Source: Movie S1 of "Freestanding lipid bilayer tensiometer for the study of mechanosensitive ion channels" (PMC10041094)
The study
The authors build an instrument that applies a known water pressure across an artificial lipid bilayer, made from lipid in n-decane over a round hole (about 100 µm or more) in a plastic (FEP) film, and works out the membrane tension from its curvature. They use it to study ion channels. There are no cells.

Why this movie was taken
It belongs to the experiments in which pressure is applied suddenly rather than slowly. A step of 4 mmH2O is applied from a computer-controlled manometer. Single greyscale view from above through a 40× objective, apparently transmitted light; no fluorescent marker is mentioned for this movie. In this set-up the thin bilayer lies in the hole and is surrounded by a torus (a thicker border of decane and lipid). The lipid mixture, whether channels are present, and when in the film the pressure changes are not stated. The droplet-like objects are not identified. Playback is 20 times real speed; no clock is printed. Scale bar 50 µm.

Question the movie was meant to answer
What happens to the size and shape of the bilayer and its border after a sudden pressure step, and over what course?

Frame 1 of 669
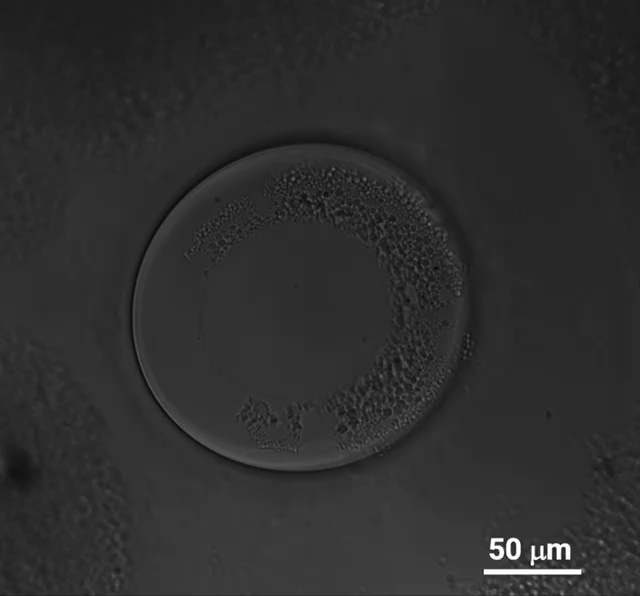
A planar lipid bilayer spans the hole in the plastic film: two lipid monolayers with their tails pressed together, bordered by a torus where the same monolayers separate around decane and seal the bilayer to the rim. From the scale bar, the hole is about 170 µm across and the bilayer about 95 µm, leaving a border of roughly 35-40 µm. The smooth, featureless centre is the bilayer; its edge shows as a faint arc where the border is clear and is outlined elsewhere by a dense crowd of droplet-like bodies. These bodies stop at that edge, so they probably sit in the thicker torus; they could be water droplets in decane or lipid-rich material.

Because lipid and solvent can move between torus and bilayer, the bilayer can change area without much stretching of its molecules. Its tension is set largely by the balance with the monolayers at the border. A pressure difference should bow it, with tension, curvature and pressure linked by Laplace's law. The sudden step tests how fast the border yields and where a new balance settles. For now, the bilayer is intact, nearly circular and roughly central, consistent with rest, although a single view from above cannot exclude slight bowing.

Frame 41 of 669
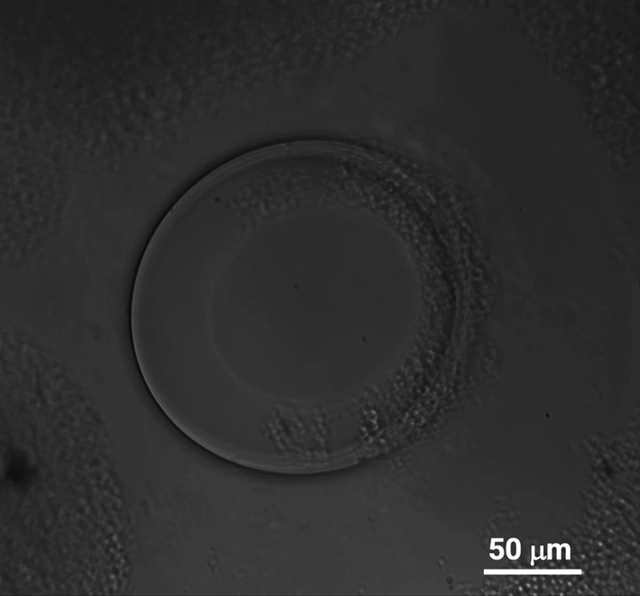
The bilayer and its border appear to have taken the pressure step and started to yield. After a quiet start, the droplets in the torus abruptly lose sharp focus while the rim stays crisp, so the film has probably bowed out of the plane: its curvature must rise until tension balances the new load, about 39 Pa if the full 4 mmH2O acts.

A slower change follows. The bilayer widens from about 97 to 107 µm, less clearly along the other axis, and its edge becomes a faint continuous ring. It probably gains area as monolayers at the border zip together and decane drains into the torus, rather than by molecular stretching; bowing and defocus make the width approximate.

The border yields unevenly. Droplets slide roughly 15 µm toward the already crowded side, and some now overlie the plastic beyond the rim. The hole stays put, so this is flow or tilting of the torus, not stage drift. The bilayer remains intact.

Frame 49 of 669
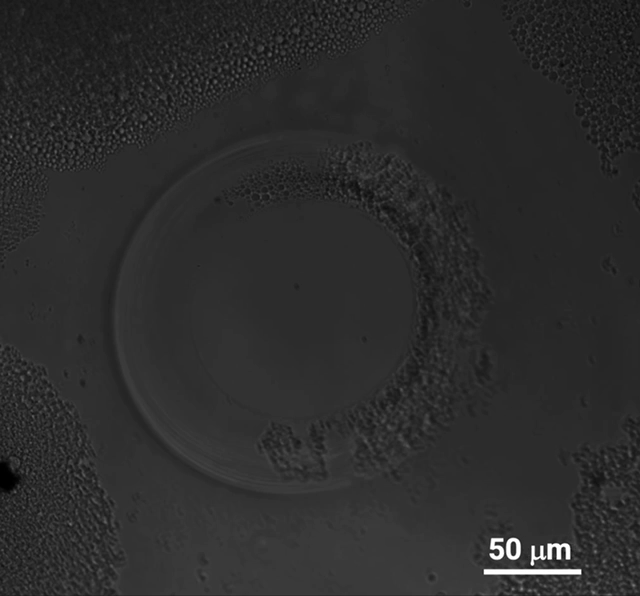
The bilayer probably keeps gaining area at its border's expense and becomes rounder: from about 107 by 96 µm to roughly 114 by 112 µm, with most of the change early in this interval and little later. Monolayers continuing to zip together as decane is displaced would explain this, but the focal plane shifts at the same time, so part of the gain may be apparent.

This shift involves the whole film: droplet patches on the plastic far from the hole come into focus, the rim blurs and looks wider, and everything moves sideways by about 8-9 µm. The microscope was probably refocused onto the plastic, although flexing under pressure is possible. It differs from the earlier blurring of the torus, when the rim and distant patches hardly changed, so the bowing inferred then still stands. The earlier sliding of droplets also stands, because distant patches moved less than 1 µm meanwhile.

In sharper focus, the droplets pack like a foam without visibly merging, probably because lipid monolayers coat them. They still stop at the bilayer's edge, consistent with confinement to the thicker border. The bilayer remains intact.

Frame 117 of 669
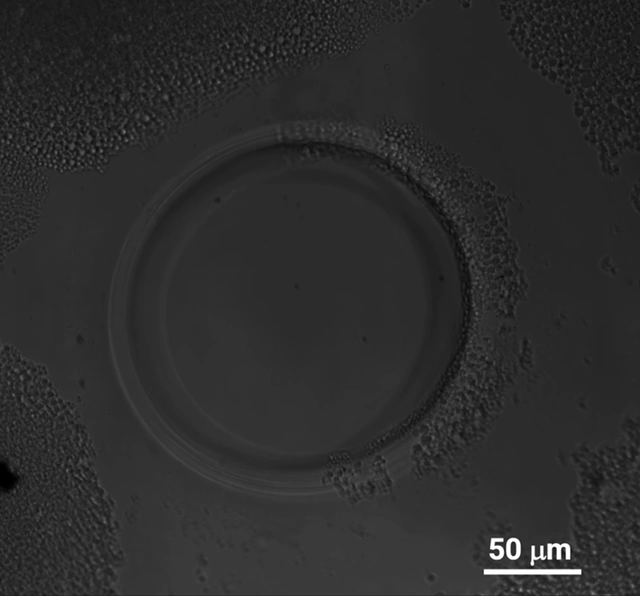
The film is probably bulging into an increasingly steep dome while its droplet-laden border is driven outward. Along the crowded side, the droplets' inner front retreats about 25 µm to near the rim, fast at first and then more slowly. Droplets there come to look crowded and radially flattened, as on a steep surface seen nearly edge-on, and a dark ring sharpens beside them, about 170-175 µm across. At constant pressure a fluid film must curve until tension balances the load; if it is near-hemispherical and the full 39 Pa acts, Laplace's law gives roughly 1.7 mN/m.

The faint inner ring widens from about 113 to 135-145 µm, slowing only slightly and mainly on the less crowded side. Distant droplets hold their place and focus until the last few frames, so this widening is not a focus effect. If the ring is still the bilayer edge, area keeps growing as monolayers zip together; refraction by the dome is the alternative. A clear strip of about 18 µm now separates ring from droplets, so droplets no longer reliably mark the bilayer's edge, as I assumed earlier. The film remains intact.

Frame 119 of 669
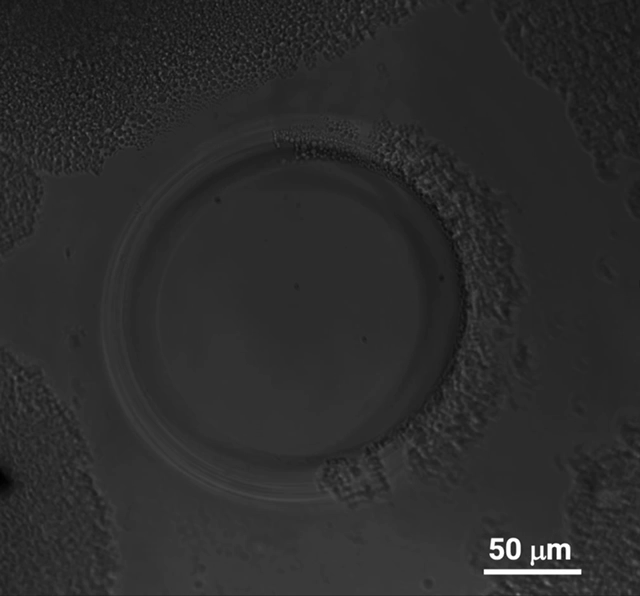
The bilayer and border do not measurably change size over these two frames. The film has shifted abruptly relative to focus again, by refocusing or by flexing under pressure: droplets on the surrounding plastic change contrast and many blur, and the hole and the distant patches move sideways together by about 3-4 µm. The faint inner ring moves with them and stays about 135 µm wide, so this step shows no further zipping of monolayers and no yielding of the border.

The shift does reveal depth. Droplets at the hole's margin sharpen into tightly packed rows while those farther out on the plastic blur, so they lie at different heights, with some probably coating the hole's wall or the steep outer part of the torus. This supports a steep surface there, but not specifically a dome. The dark ring I linked to bulging nearly matches the hole's width and may partly be the wall itself, so my hemispherical tension estimate is less secure. The film remains intact.

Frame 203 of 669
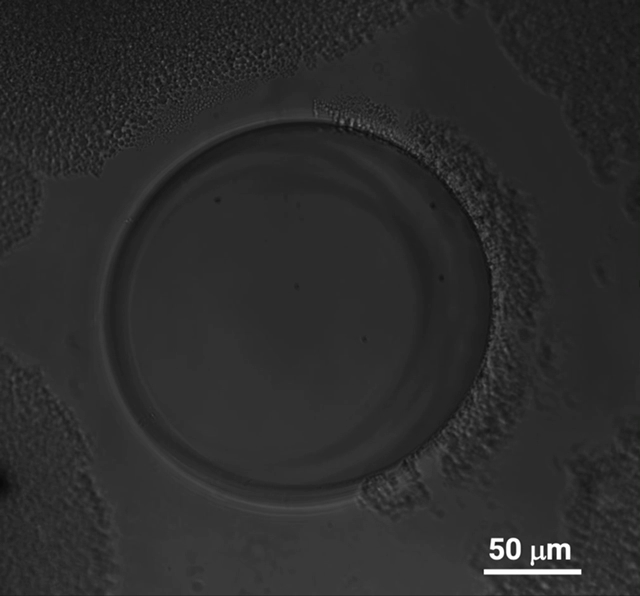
The film is probably still spreading under the load, pushing its droplet-laden border outward at a gently slowing rate. The dark outline grows from about 172 to 198 µm, while distant droplets on the plastic stay put, so stage drift does not explain it. The droplet mat slides about 15 µm away as a coherent sheet, its outer edge moving too, so its droplets are displaced rather than just compressed.

Because the outline moves over the plastic, it is not simply the hole's wall, as I suggested last time. It now covers the fine concentric lines that marked the less crowded rim; the film either bulges over that rim or its attachment slides along a tapered wall. On the less crowded side the faint inner ring keeps advancing, by about 14 µm, whereas an arc on the crowded side stays put. They are probably different structures: the moving ring may still be the bilayer's edge, and the fixed arc is probably part of the hole.

Lipid and decane from the border probably supply the new area. The widening slows modestly but is far from stopping, so tension has probably not yet balanced the pressure, and the film remains intact.

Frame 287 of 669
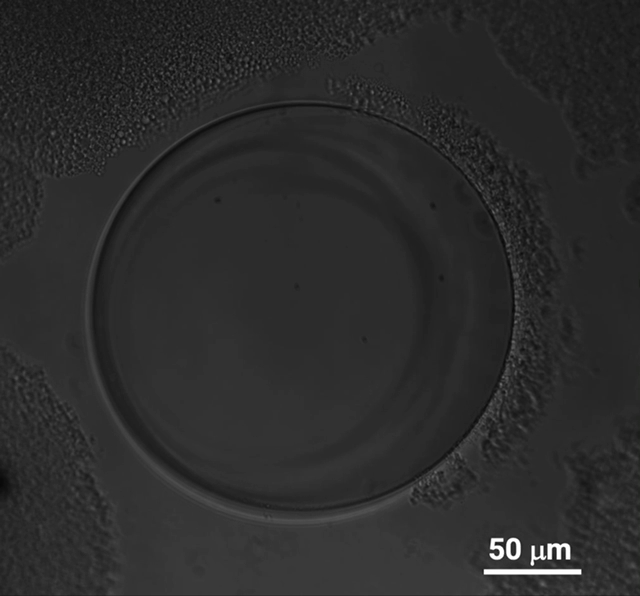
The film keeps inflating almost steadily, as expected if the load now exceeds what its tension can balance. The outline widens from about 198 to 218 µm, similar to or slightly slower than before. If this is the widest part of a dome bulging beyond its roughly 170 µm hole, growth flattens its curvature: balancing 39 Pa would require tension to rise from about 1.9 to 2.1 mN/m. Border lipid and decane probably supply new area at nearly constant tension, so growth need not stop by itself; flow of water or border material would limit its pace.

The outline reaches the neighbouring droplet patch without clearly pushing it, favouring an overhang, although sliding attachment remains possible. The border mat moves outward about 10-12 µm and its separate clump also slides along the margin, so the border flows unevenly.

On the less crowded side, the faint inner ring gains on the outline, and the strip between them narrows from about 16 to 12 µm. If the ring is the bilayer's edge, thin bilayer is replacing the thicker border, though a tilting surface would also look narrower from above. The fixed arcs on the crowded side do not take part. The film remains intact.

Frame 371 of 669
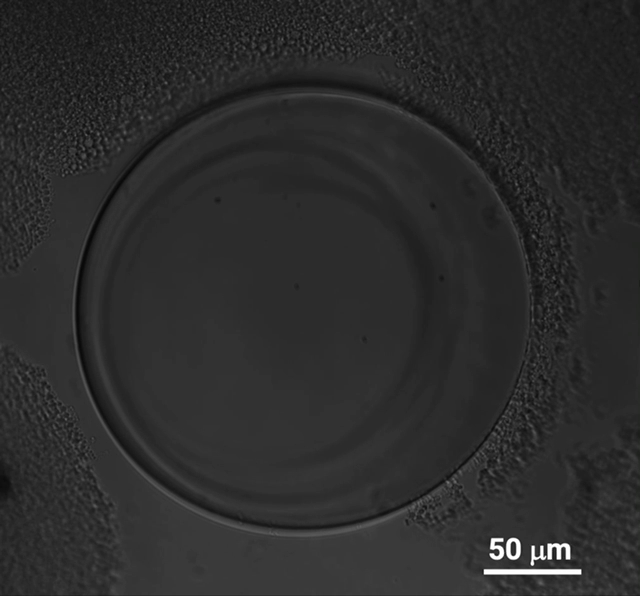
The film keeps inflating without approaching balance. The outline widens steadily from about 218 to 236 µm, slightly less per interval than before, yet its diameter cubed has risen almost equally over the last three equal intervals. If the film is near-spherical, water is probably entering at a nearly constant rate, so flow may set the pace rather than a stiffening film. Balancing 39 Pa at this width would need about 2.3 mN/m.

The outline is sharpest early in the interval, then its contrast reverses while droplets on the plastic keep their focus. The bulge's widest part has therefore probably moved through the focal plane, as expected for a film growing taller as well as wider. The outline leaves the fixed arcs behind; the main one, about 165 µm wide, matches the original hole and is probably its rim seen out of focus.

The border mat slides outward another 8-10 µm. The droplet sheet beyond its upper part does the opposite: around frames 321-347 it sweeps about 25-30 µm toward the bulge and closes the clear lane. Pushing by the bulge cannot explain this; flow over the plastic might. On the opposite side, the outline reaches a patch without clearly displacing it. The film remains intact.

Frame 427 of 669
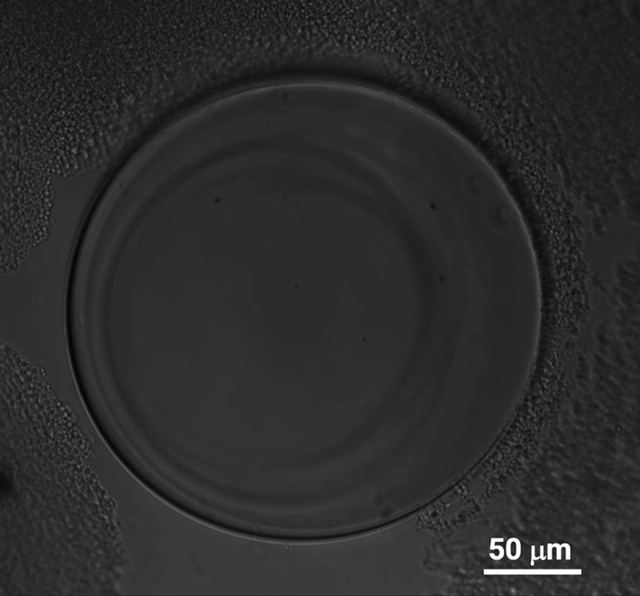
The film keeps inflating without a sign of reaching balance. Its outline widens gradually from about 235 to 244 µm over a shorter interval, so the rate of estimated volume gain is similar or slightly lower, within measuring error. Flow through the hole could still set the pace; balancing the full 39 Pa as a near-spherical bulge would now take about 2.4 mN/m.

The border mat and its clump slide outward another 5-7 µm. A second droplet sheet, lower on the crowded side, now advances toward the bulge by tens of micrometres and closes much of the clear lane, while the upper sheet that moved earlier has stopped. Sheets thus move in turn while the film grows smoothly. They may be carried by lipid and decane drawn over the plastic toward the growing film, but a return flow is also possible.

On the opposite side, the outline closes on patches that stay put, again favouring an overhang. The arcs matching the original hole barely move, and the film remains intact.

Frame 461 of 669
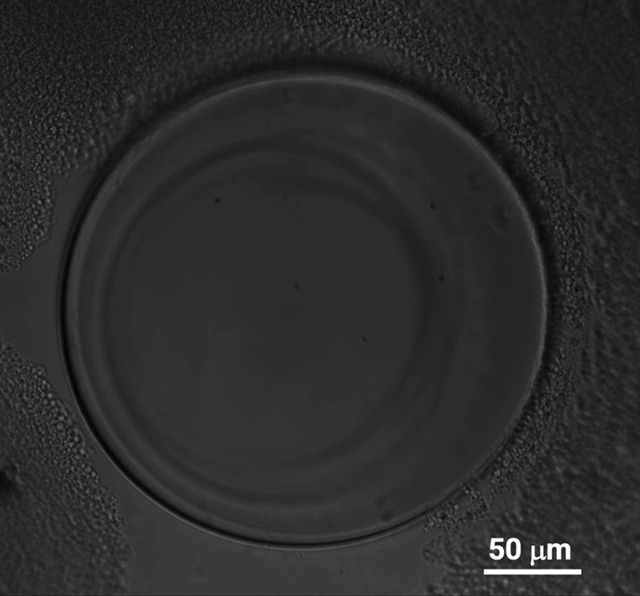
The film keeps inflating steadily, with no sign that its tension is catching up with the pressure. The outline widens from about 243 to 250 µm. The estimated volume gain per frame is at least as high as in the last interval and, averaged over both, close to the earlier rate, so the small drop noted before was probably measuring error. A roughly constant inflow of water still fits, while border lipid and decane probably supply new area. Balancing the full 39 Pa as a near-spherical bulge would now take about 2.4-2.5 mN/m.

A few blurred spots near the film's margin seem to move outward with it, perhaps inclusions carried by the expanding film. The sharp specks in the middle and the arcs from the original hole stay put, so they do not track its flow.

The border mat's outer edge hardly advances, so its visible band narrows as the outline approaches, by overlap or compression. On the opposite side, the outline almost touches the droplet patch without clearly displacing it. The film remains intact.

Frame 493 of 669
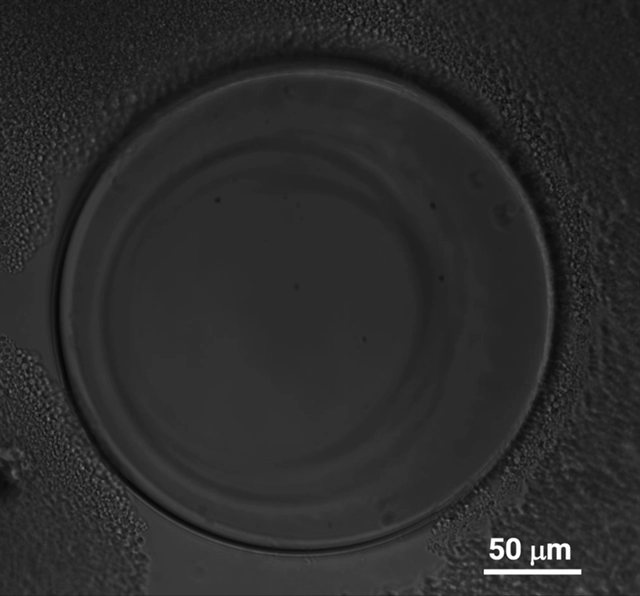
The film keeps inflating at much the same pace, so its tension still shows no sign of balancing the pressure. Its outline widens gradually from about 250 to 256 µm, and the estimated volume gain per frame remains within the earlier range. Flow through the hole could still set the pace. A near-spherical bulge would now need about 2.5 mN/m to balance the full 39 Pa. Two faint spots near its margin drift outward by 2-3 µm, roughly in proportion to the widening, which suggests that they ride on the expanding film.

On the less crowded side, the lower droplet patch is no longer stationary, as it seemed earlier. From about frame 477 its droplets slide roughly 7-15 µm toward the bulge and meet the outline, and its front enters the clear area by about 10 µm. The patch above barely moves. Outward pushing would not explain motion toward the bulge. Lipid and decane may be flowing over the plastic toward or around the film, perhaps feeding its growth, but the start is abrupt while the film's growth is smooth. The film remains intact.

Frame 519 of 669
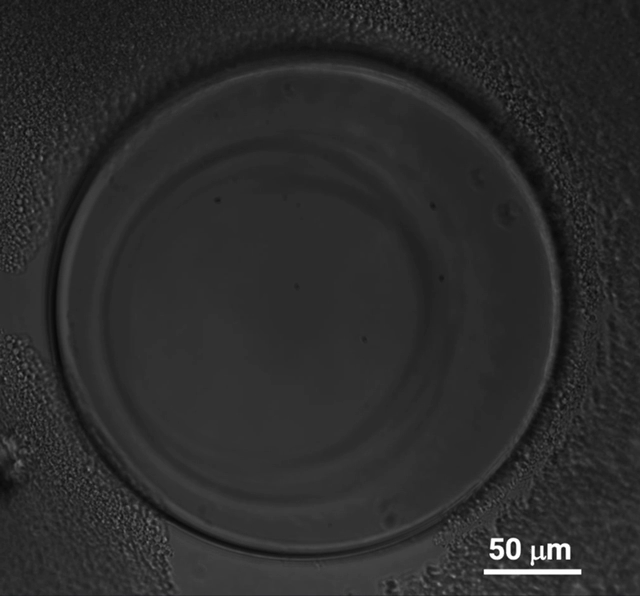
The film keeps inflating at an unchanged pace, so its tension still shows no sign of balancing the pressure. Its outline widens gradually from about 256 to 261-262 µm, and the estimated volume gain per frame stays within the earlier range. Steady inflow of water remains the simplest explanation. Balancing the full 39 Pa as a near-spherical bulge would now take about 2.5-2.6 mN/m. Blurred spots near the film's margin drift outward by 1-2 µm, again as if carried by the expanding film.

The front of the lower droplet patch on the less crowded side advances another 14 µm or so into the clear lane as its droplets keep sliding toward the bulge. Most of this happens before about frame 505, and the patch then slows sharply. From the opposite side of the same clear lane, a few droplets also enter, so the lane narrows from both ends. This convergence fits lipid and decane flowing over the plastic toward the growing film, although a return flow in the surrounding liquid could do the same. Such a brief burst is unlikely to set the pace of the steady inflation. The film remains intact.

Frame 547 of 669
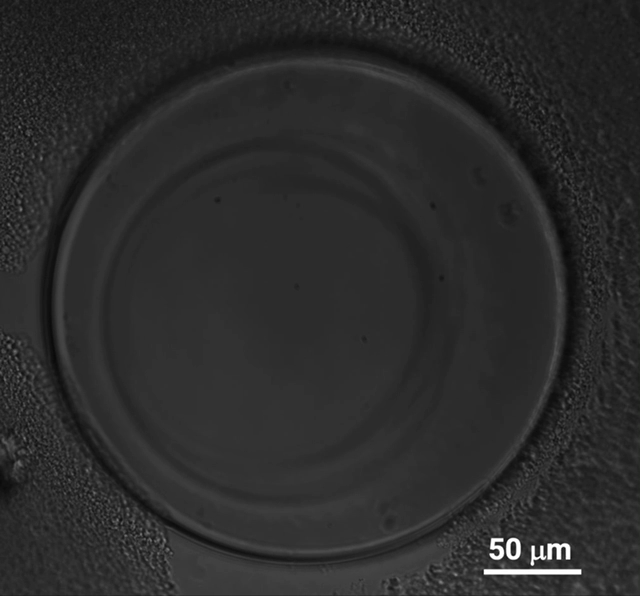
The film keeps inflating at much the same pace, so its tension still shows no sign of balancing the pressure. Its outline widens gradually from about 261 to 266-267 µm, keeping the estimated volume gain per frame within the earlier range, as steady water inflow would predict. A near-spherical bulge would now need about 2.6 mN/m to balance the full 39 Pa. Blurred spots near its margin again drift outward by 1-2 µm.

The bulge looks off-centre: its crowded side advances perhaps twice as far as the opposite side, and its middle lies about 20 µm from that of the arcs matching the hole. Part of this may be viewing angle. The hole itself slid sideways whenever focus changed, and its two sets of arcs have different centres, so the line of sight is probably oblique and a tall bulge would look displaced from its base. Real tilt of the bulge or plastic, or attachment that has slid unevenly, could also contribute.

The lower droplet patch has stopped advancing, although a few droplets still enter the opposite end of the clear lane. Flow over the plastic is therefore not simply tied to the film's steady growth. The film remains intact.

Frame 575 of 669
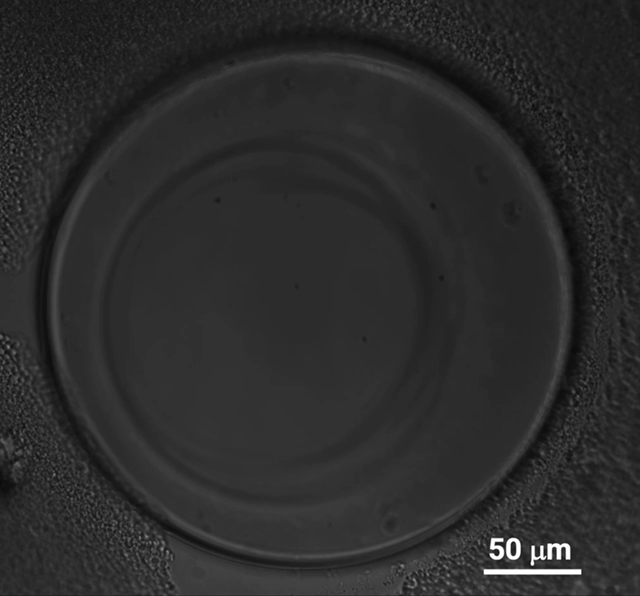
The film keeps inflating at a similar pace, with no sign that its tension is catching up with the pressure. Its outline widens gradually from about 266-267 to 270-271 µm, so the estimated volume gain per frame remains within the earlier range, as steady water inflow would predict. Balancing the full 39 Pa as a near-spherical bulge would now take about 2.6-2.7 mN/m. The margin advances on both sides while the arcs matching the hole stay put.

Several small spots become easier to see near the upper margin. They may be bits of lipid or decane carried in as border material supplies new area, but inclusions already present could simply have come nearer to focus.

The lower droplet patch has stopped advancing, whereas denser droplets at the other end of the clear lane move in by roughly 10 µm. This one-sided filling fits local flow over the plastic better than even convergence on the film, which I suggested earlier. The film remains intact.

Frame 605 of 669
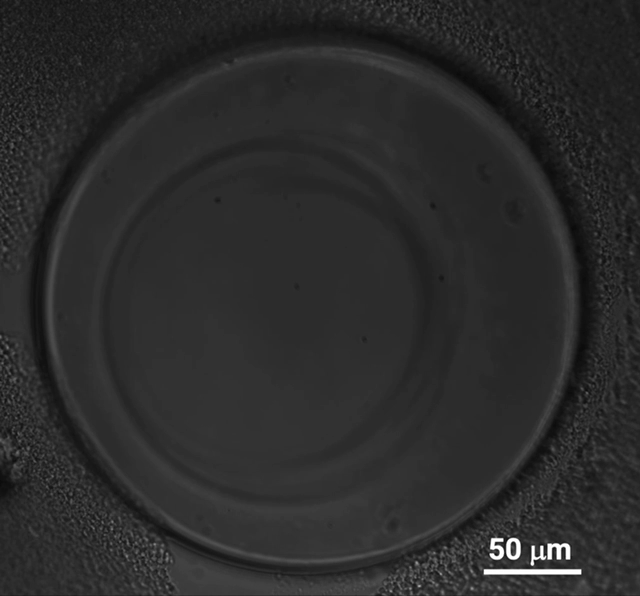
The film keeps inflating, so its tension still shows no sign of catching up with the pressure. Its outline widens gradually from about 270-271 to 275-276 µm. Growth in width has held at nearly the same pace since about frame 430, so on a larger bulge the estimated volume gain per frame has crept up, by roughly a quarter. Inflow of water is therefore probably rising slowly rather than staying constant, although the softening margin limits precision. Balancing the full 39 Pa as a near-spherical bulge would now take about 2.7 mN/m.

The film's margin becomes softer and broader while the stationary specks stay sharp. Its widest part is therefore probably moving away from the focal plane, as expected for a bulge growing taller as well as wider. Spots near the margin drift outward by 1-2 µm, roughly in proportion to the widening, but several also fade. That favours passing through focus over newly supplied lipid or decane, one of the options I gave last time.

Dense droplets again advance about 10 µm from the same end of the clear lane, while the opposite front stays put, so the flow over the plastic remains one-sided. The film remains intact.

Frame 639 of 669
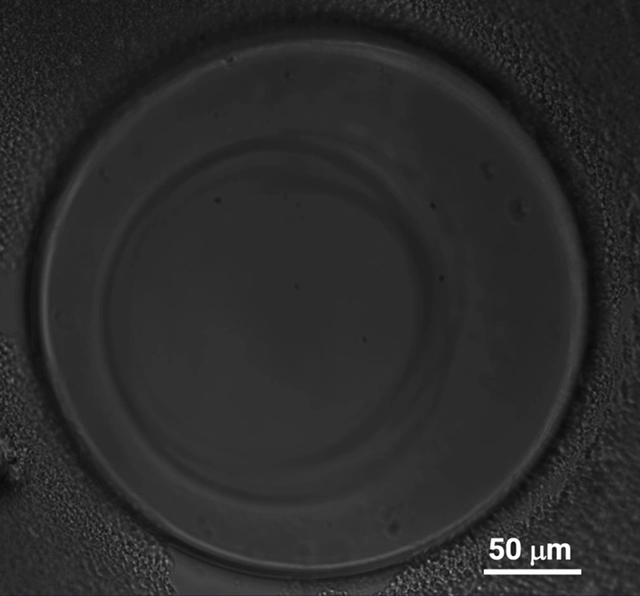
The film keeps inflating, so its tension still shows no sign of catching up with the pressure. Its outline widens gradually from about 275-276 to 281 µm, at least as fast as before, so the estimated volume gain per frame is now about a third higher than around frames 427-461. Beyond a hemisphere, this would be expected: at nearly constant tension a larger bulge balances less of the pressure, leaving more to drive water in. Balancing the full 39 Pa as a near-spherical bulge would now take about 2.75 mN/m.

Growth remains lopsided: the crowded side advances nearly twice as far as the opposite side, while the arcs matching the hole stay put. An oblique view of a tall bulge, real tilt or uneven attachment could still explain this. Spots near the film's margin move outward by 1-2 µm, about in proportion to the widening. They fit a fluid film spreading as a whole, but are too few and too close to the measuring limit to show where new area enters.

The fronts bounding the clear lane do not clearly advance, so the one-sided flow over the plastic may have slowed while inflation continued. The film remains intact.

